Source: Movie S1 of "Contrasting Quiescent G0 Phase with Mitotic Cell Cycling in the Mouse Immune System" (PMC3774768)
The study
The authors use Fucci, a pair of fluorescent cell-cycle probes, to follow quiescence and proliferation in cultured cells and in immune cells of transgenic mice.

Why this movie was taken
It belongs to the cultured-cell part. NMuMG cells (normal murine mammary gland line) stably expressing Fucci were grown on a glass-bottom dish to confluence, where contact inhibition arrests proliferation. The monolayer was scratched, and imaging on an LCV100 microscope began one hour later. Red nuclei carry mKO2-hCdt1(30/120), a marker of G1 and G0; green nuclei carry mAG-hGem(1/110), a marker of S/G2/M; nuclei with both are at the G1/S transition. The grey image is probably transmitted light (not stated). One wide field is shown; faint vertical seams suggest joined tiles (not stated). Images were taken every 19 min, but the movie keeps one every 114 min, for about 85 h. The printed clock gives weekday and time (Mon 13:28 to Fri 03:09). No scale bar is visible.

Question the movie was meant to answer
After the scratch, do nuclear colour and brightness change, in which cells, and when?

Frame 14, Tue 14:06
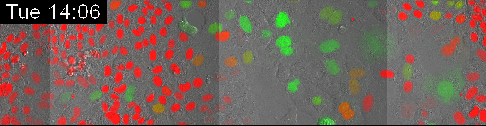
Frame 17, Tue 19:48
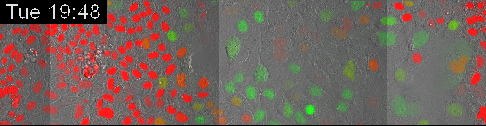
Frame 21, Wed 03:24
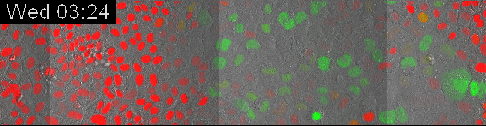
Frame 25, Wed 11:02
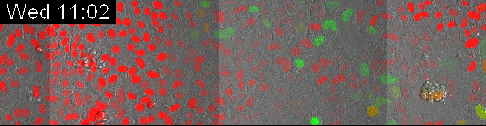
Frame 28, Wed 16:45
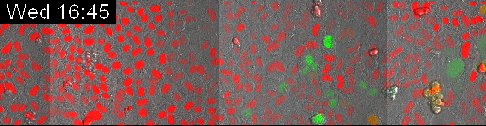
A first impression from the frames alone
Cytoplasmic mAG-hGem haze in giant cells while the nucleus still carries mKO2-hCdt1 or lacks strong Geminin. Frames: around Tue 16:00 to 23:36 a giant cell shows a cell-wide mAG-hGem haze around a mixed, lobed nucleus, which becomes strongly mAG-hGem positive only later. At Wed 12:56 another broad haze precedes one large mAG-hGem nucleus at 16:45. A third large cell shows haze around a distinct nucleus at Tue 12:12 to 14:06 before rounding at 16:00. Ordinary cells mostly show nuclear mAG-hGem until mitosis. Inference: in very large cells APC/C-Cdh1 may be lost in the cytoplasm before the nucleus, or nuclear import of Geminin may be limiting, so the reporter reads compartments rather than one whole-cell phase.

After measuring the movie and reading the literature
Giant cells show Geminin reporter in the cytoplasm
Near a wound, seven unusually spread mammary cells let a normally nuclear cell-cycle reporter show in the cell body, but in all five whose nucleus could be measured the nucleus was greener than the cytoplasm, and only one of the seven showed haze before any visible green nucleus.

What cannot be tested comes first: the movie has no z-stack, DNA measure, import control or envelope marker, so the cause of the haze remains open. The count also goes against the first reading. Of seven hazy cells, five have a measurable nucleus, and in all five it is greener than the surrounding cytoplasm; one cell (C) shows haze before a visible green nucleus, and one (D) cannot be ordered.

The haze itself is real. In the lobed giant A the green forms a flat, sharp-edged, cell-shaped area that moves with its nucleus. Red-only nuclei show almost no green, brighter ordinary nuclei cast no such halo, and A's red reporter shows no matching rise outside its nucleus. Hazy frames reach a ring/nucleus ratio of about 0.1 to 0.5, against a median of 0.022 and a 99th percentile of 0.138 in 249 ordinary detections, so the weakest hazy frames overlap the ordinary range.

The order does not support a cytoplasm that changes phase first. In A nuclear green rises first, while the nucleus still looks orange from leftover red; this is the usual G1/S overlap plus a cytoplasmic pool. B had a strongly green nucleus before marked haze, then lost nuclear signal as the cytoplasm gained, and rounded up. F was also nuclear first.

C is the exception: haze without nuclear peak, then a bright nucleus, then haze alone, then nothing. Its end resembles the dim, tile-filling green before loss in Fig. 1h. Its beginning could be delayed import, a ruptured envelope or an overlying cell. E's diffuse blob and G's abrupt loss of haze also fit transient events, though G's linking is tentative.

My best guess is imperfect import or retention of the probe in some very spread cells, with mitotic release in others; polyploidy is inferred from shape only. I claim this for the seven cells, not for giant cells in general.

The source paper describes nuclear signals, the timing at the edge and one tracked cell, and neither reports nor plots the haze. The nearest paper opened, on drugged NMuMG cells, covers endoreplication by nuclear colour. What remains new is cytoplasmic Geminin probe in a few undrugged spread cells, probably an ordinary limit of the reporter. The lymph node movies cannot test it.

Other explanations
1. Cytoplasmic APC/C-Cdh1 lost before nuclear (reader's idea), about 5%. For: C, 1 of 7. Against: nuclear green higher in 5 of 5 measurable cells and clearly first in A, B and F. Haze alone cannot report local APC/C activity without separating synthesis, import and destruction.
2. Transient nuclear envelope rupture, or breakdown at mitosis in flat cells, as the main cause, about 25%. For: C frames 26 and 29, E frame 18, G's drop from 0.5 to 0.03. Against: A keeps haze for over 11 h with red ring only 1-5 and not rising. Limit: old red protein may be bound, so this is not a full test.
3. Out-of-focus or overlying cell, about 10%. For: not excluded for C, E or F, no z-stack. Against for A and B: sharp plateau; no red halo in A; brighter nuclei cast none.
4. Thickness or display scaling, about 5%. Against: A's nuclear green is in the ordinary range (38-59, frames 15-19; ordinary bin medians 44-67) while its ring is several times above ordinary rings. Cell height is unmeasured.

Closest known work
Nearest opened: PMC3277280 (by passages). Same: NMuMG cells, related Fucci2 probes, LCV100, tetraploid/endoreplicating cells and mis-segregation with envelope breakdown. Differs: drug-treated, and the passages I read describe nuclear colours only. Left as new: cytoplasmic Geminin probe in some undrugged spread cells after a scratch.
PMC5177773 (by passages): FUCCI in paclitaxel-induced polyploid giant cancer cells; phase colours, no cytoplasmic reporter in the passages read.
PMC10958192 (opened): hGem(1/110) carries a nuclear localization signal; legend marks envelope breakdown and re-formation; abstract claims more reliable nuclear labelling than mAG/mKO2. No giant cells in what I read.
PMC1621056 (by passages): lists Yoshida 2005 on geminin nuclear import in Xenopus eggs; title only.
PMC4029599 (not opened, abstract): cytoplasmic p21 in trophoblast giant cells, a different protein.
PMC4962089 (not opened, abstract): shuttling reporter escaping at nuclear rupture, a rival mechanism.

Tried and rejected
Red-to-green bleed-through: rejected. Halo from bright nuclei: rejected for A and B. Haze as a general feature of large nuclei: rejected. Cytoplasm-first as a rule: rejected (5 of 5 measurable cells). 'Lacks strong Geminin' for B: rejected (nucleus 126 before haze).

Results against my own reading: C frames 25-26; E frame 18; G's abrupt fall of haze; overlap of the ordinary 99th percentile (0.138 on fixed background) with the weakest hazy frames. Green was not conserved in C from frame 28 to 29 (18.4k to 7.6k, windows differ), so breakdown without degradation is not shown.

Corrected: the first version compared hazy cells on fixed background with ordinary cells on local background; both are now given. A check's size-bin ratios used too high a background (1.8). Ordinary sampling skips irregular objects and ring pixels above 25, which biases against finding haze. B frame 15 and D masks include neighbours. Frames 10-11 of F and all linking of G are by eye.

